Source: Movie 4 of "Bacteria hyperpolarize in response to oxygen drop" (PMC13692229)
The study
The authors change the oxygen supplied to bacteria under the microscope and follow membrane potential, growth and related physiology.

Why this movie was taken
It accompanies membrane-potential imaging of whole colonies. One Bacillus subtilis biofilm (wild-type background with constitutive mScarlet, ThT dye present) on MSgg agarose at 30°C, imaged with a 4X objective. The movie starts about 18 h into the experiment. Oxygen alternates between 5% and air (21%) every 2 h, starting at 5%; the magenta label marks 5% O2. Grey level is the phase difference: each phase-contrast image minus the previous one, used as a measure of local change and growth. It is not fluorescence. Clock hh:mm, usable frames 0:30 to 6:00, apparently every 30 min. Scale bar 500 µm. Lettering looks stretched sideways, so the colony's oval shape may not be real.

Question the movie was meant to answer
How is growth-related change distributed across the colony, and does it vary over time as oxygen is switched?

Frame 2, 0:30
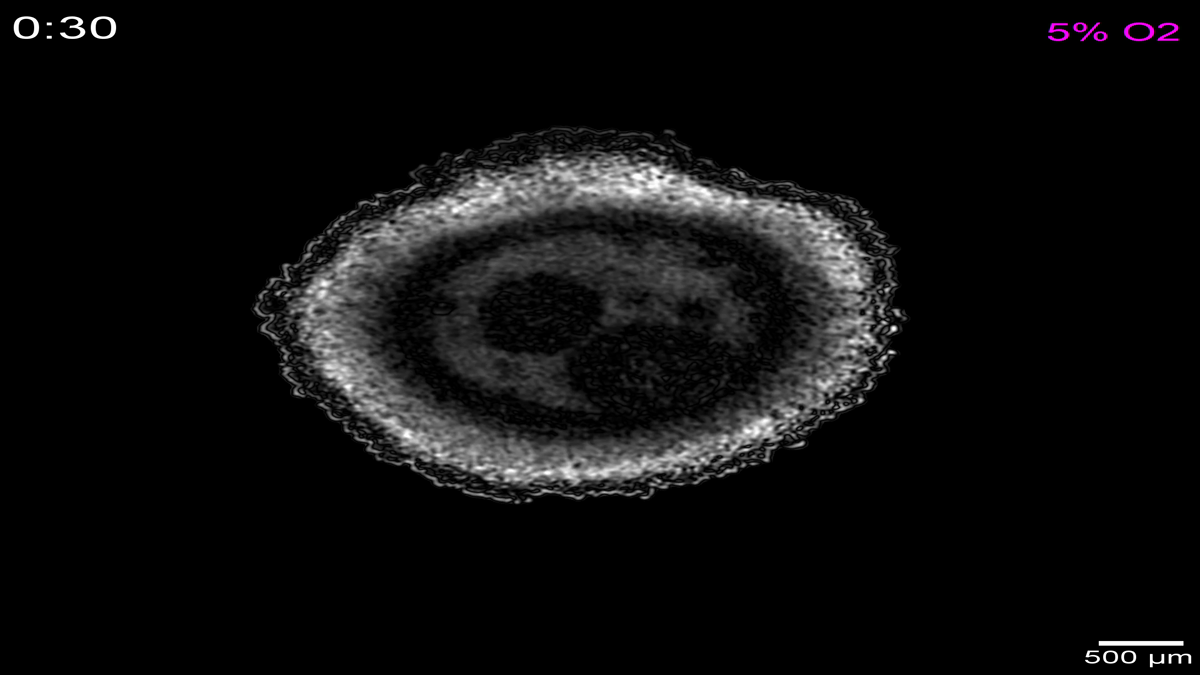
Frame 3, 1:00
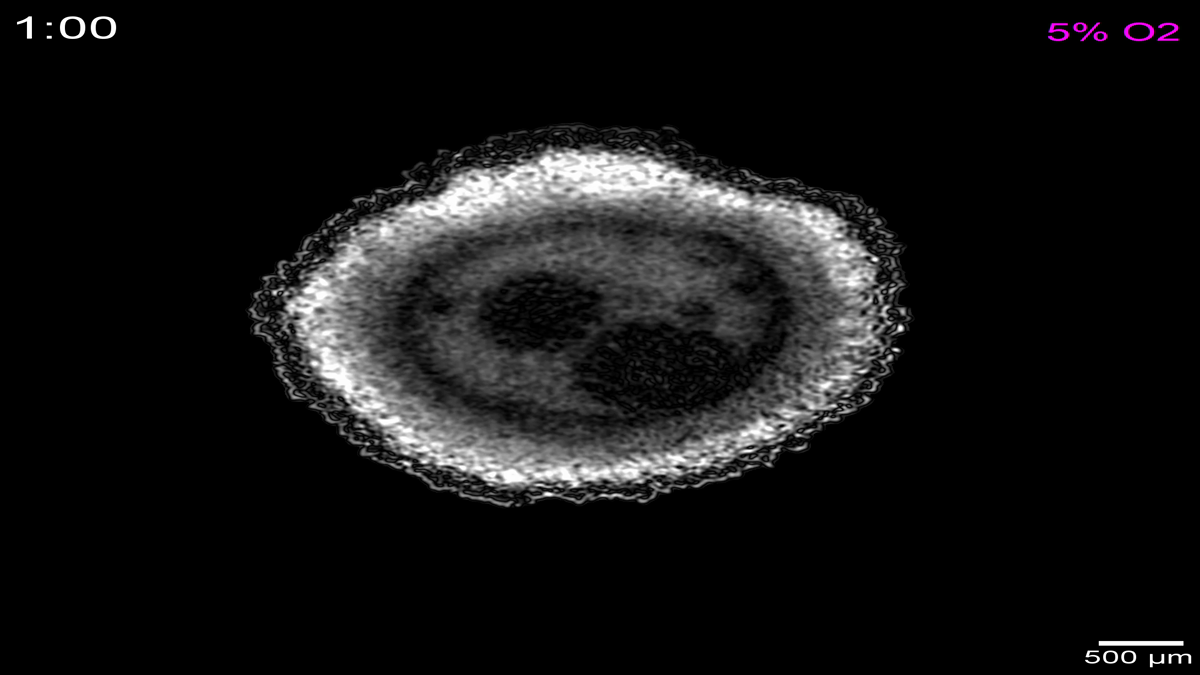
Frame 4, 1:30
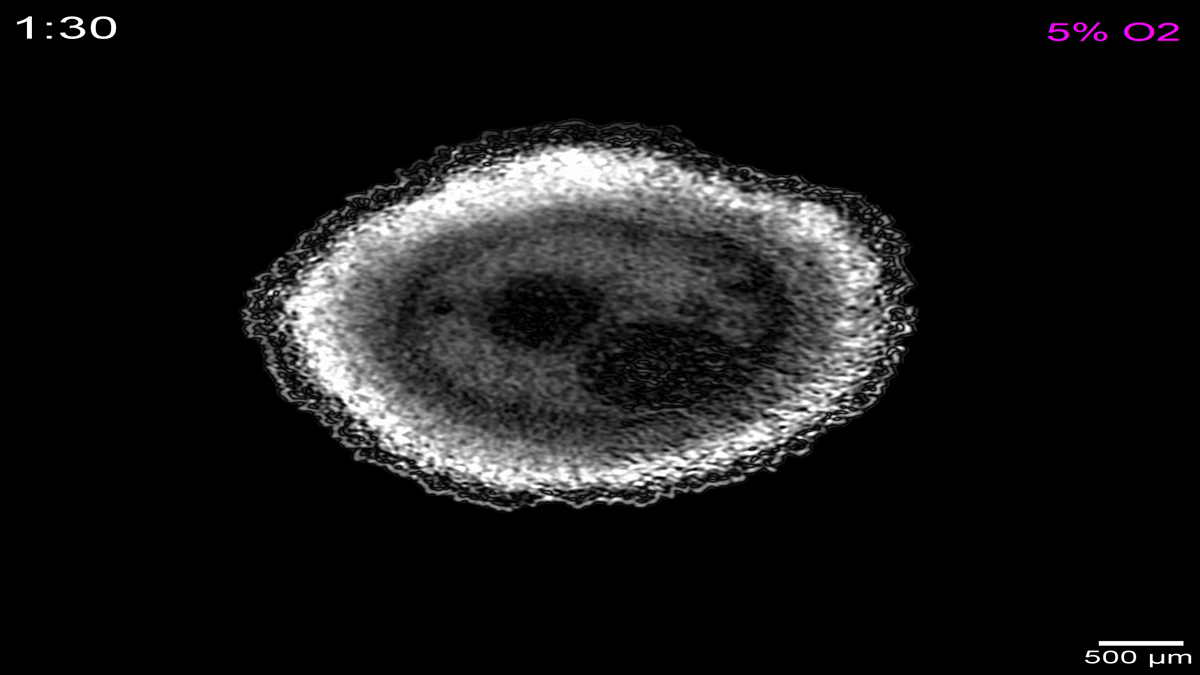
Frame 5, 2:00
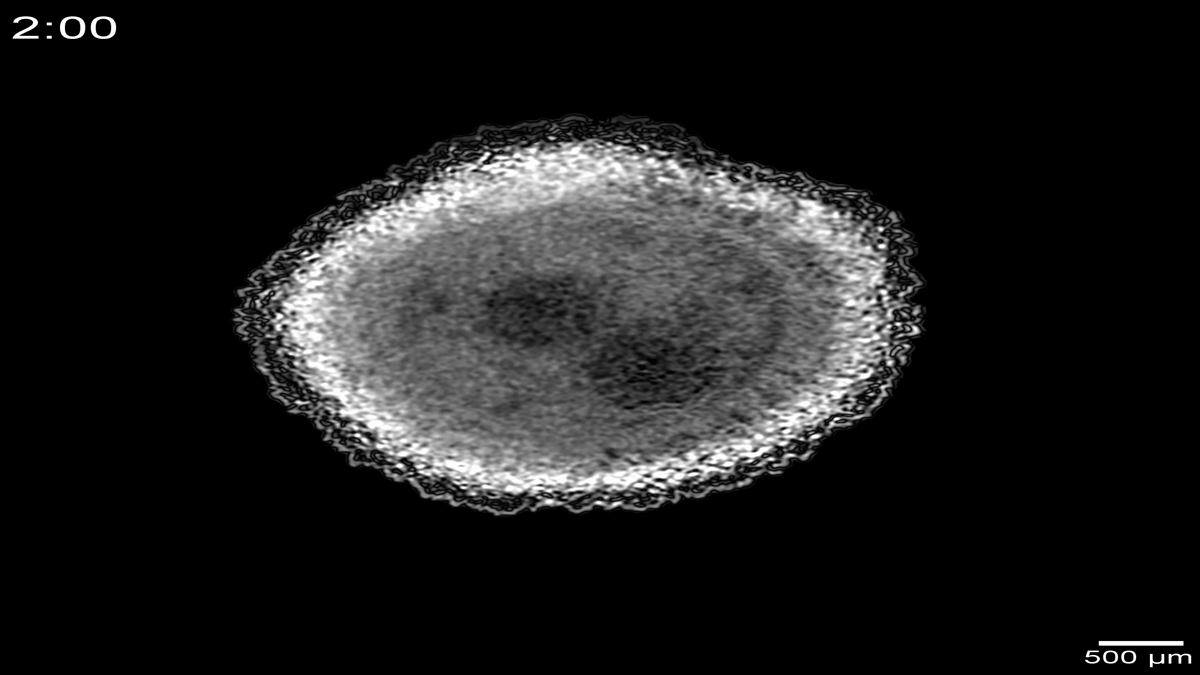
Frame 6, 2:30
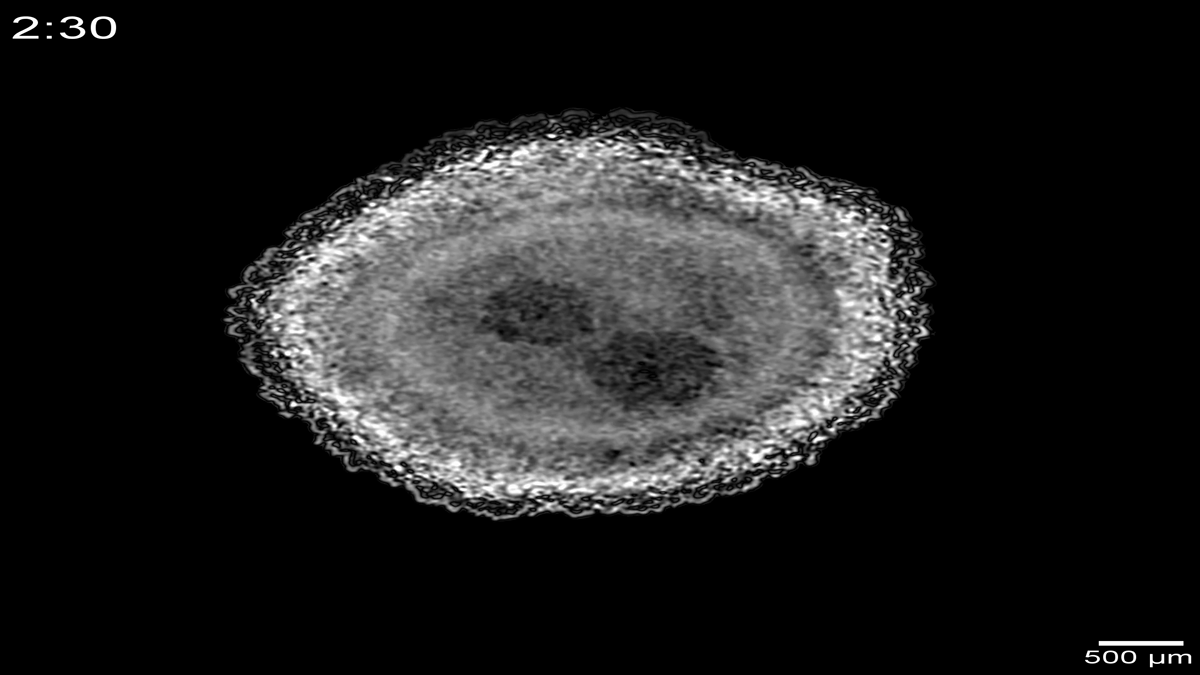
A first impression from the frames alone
The quiet boundary seems to move inward in 5% oxygen and outward in air. Seen by eye: from 0:30 to 1:30 the dark ring narrows and its remnant lies deeper in the colony as the belt's inner flank broadens inward, although the rim moves outward. After re-forming in air, the minimum at 2:30 to 3:30 lies nearer the margin and seems to shift outward. The notes describe narrowing, merging and widening, but not a reversal of direction. Inference: this could be a moving front between two physiological states, such as net thickening and net optical loss, whose direction depends on oxygen. If the difference is unsigned, it could instead be a moving zero crossing with no quiet cells. Only one cycle shows it.

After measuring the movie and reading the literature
Quiet ring does not reverse direction with oxygen
In this one bacterial colony the quiet ring seen in low oxygen stayed in place around most of the colony while the edge grew away from it, and in air a different ring nearer the edge drifted outward more slowly than the edge, so one ring reversing direction was not shown.

A Bacillus subtilis colony grows mainly at its rim, so a feature inside it can seem to sink merely because the rim moves away. The first reader saw a dark ring between the growth belt and the interior and thought that it moved inward in 5% oxygen and outward in air. The decisive tests, signed images, constant oxygen and more cycles, cannot be run here. I could ask where the ring lies in this one colony.

The rings are real. In the first 5% interval the mean ring lies 845, 838 and 846 µm inside the 0:30 outline, a displacement of +2 µm (-15 to +25) while the rim advanced 87 µm. Nine of 12 sectors moved less than 43 µm and none followed the rim. But three moved inward by 51, 112 and 239 µm, and other measures lean slightly inward. A stricter injection test shows that shifts below about 50 µm could be missed. Most of the apparent sinking is thus the rim's advance; a little inward motion is not excluded.

In air a different ring appears, about 346 µm nearer the margin in 12 of 12 sectors. It drifts outward by 38 µm in an hour, in 10 of 12 sectors, while the rim moves 98 µm; so in 10 of 12 it too becomes deeper from the rim. At 2:00, seven sectors still show a trough, mostly at the old depth or deeper; no path to the new one is seen.

The second 5% interval does not repeat the motion: there is no such ring, and the belt's inner flank moves outward in the colony, though slightly deeper from the rim.

A belt riding on the rim, added to a fixed interior pattern, predicts left-out air frames best in 3 of 3. In 5% a wholly fixed pattern does better in 3 of 3, so that simple picture holds only in air. What changes optically is untested. A moving zero crossing explains little, since after 0:30 the minima stand above the noise floor; at 0:30 it cannot be told from quiet.

The paper uses the movie to say that growth is mainly at the edge. It plots radial strips and no-shift controls, but no figure was available, so it may show these rings; the passages read do not mention them. The nearest other result, a travelling polarization shell in Neisseria colonies, is a true moving zone.

What remains is modest: in air the phase-change and ThT troughs coincide within 15 µm in 3 of 3 frames, in one colony. A single reversing front is not shown.

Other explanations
1. One oxygen-directed front that reverses (about 7%). For: 3 of 12 sectors inward in 5%, several slight inward leanings, 10 of 12 outward in air. Against: mean displacement +2 µm [-15, 25]; 346 µm gap; no repeat in the second 5% interval. A slow inward motion under about 50 µm is within noise.

2. Weaker form: valley fixed in 5% but drifting outward in air, by a zone that tracks oxygen or depolarization (about 20%; may coexist). For: phase-difference and ThT troughs agree in median within 15 µm (r = 0.65, 0.81, 0.75, 12 sectors), and ThT drifts out 49 µm in 12 of 12. Against: ThT keeps a trough in the second 5% interval without a matching phase trough; belt withdrawal predicts the drift too.

3. Moving zero crossing of an unsigned difference (about 5% for the motion). For: the silent-interior histogram falls from zero with about 12% exact zeros, suiting an absolute value (inference; video resampled). The 0:30 ring reaches the noise floor, so crossing or quiet cannot be told there. Against: later minima are well above the floor.

4. Lateral drift: excluded for the deep interior. Focus or a change of display scale: not testable; interior brightening could include it.

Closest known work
Nearest: PMC13692229 (source, opened, passages): same movie, plotted as radial strips; no trough or direction in passages read. Left as new: only the measured positions of the two troughs and their match to ThT, in one colony, and possibly visible in the unseen Fig. 5.

PMC9847958 (Hennes 2023, opened, passages): in N. gonorrhoeae colonies a hyperpolarized shell travels outward with oxygen gradients and reverses under protein-synthesis inhibitors. Same: a radial zone tied to oxygen. Differs: a true moving membrane-potential shell; here phase change, no reversal shown.

PMC12919038 (opened, passages): narrow peripheral growth front in B. subtilis biofilms with a sporulation wave following the past edge path. Differs: slow one-way wave, no oxygen switching.

PMC12694845 (opened, passages): model of metabolic and potassium oscillations with outward waves.

PMC12934947 (opened, passages): gel swelling, a possible optical cause, not this pattern.

Others seen only as search results.

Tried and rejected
Circular coordinates: sector minima scattered, many missing in air. Patch centroids: jitter of several pixels. First PIV run failed; redone by template matching; its 50-80 µm values shallower than 600 µm in the first interval not used. Noise-free injection was too easy; replaced by split halves. Self-fitted superposition replaced by leave-one-out, which failed to beat a fixed pattern in 5%. My first summary called all 4:00-5:30 dips noise: at 4:00 the dip is stable (1007 [984, 1033], grey 17 against about 8 later), but lies inside the inner ring, so is another feature; 4:30-5:30 and 6:00 positions are not robust. The script's '12 of 12 closer to fixed than rim-locked' counts the 3 inward sectors as fixed, so is not used. Source figure: none could be opened.

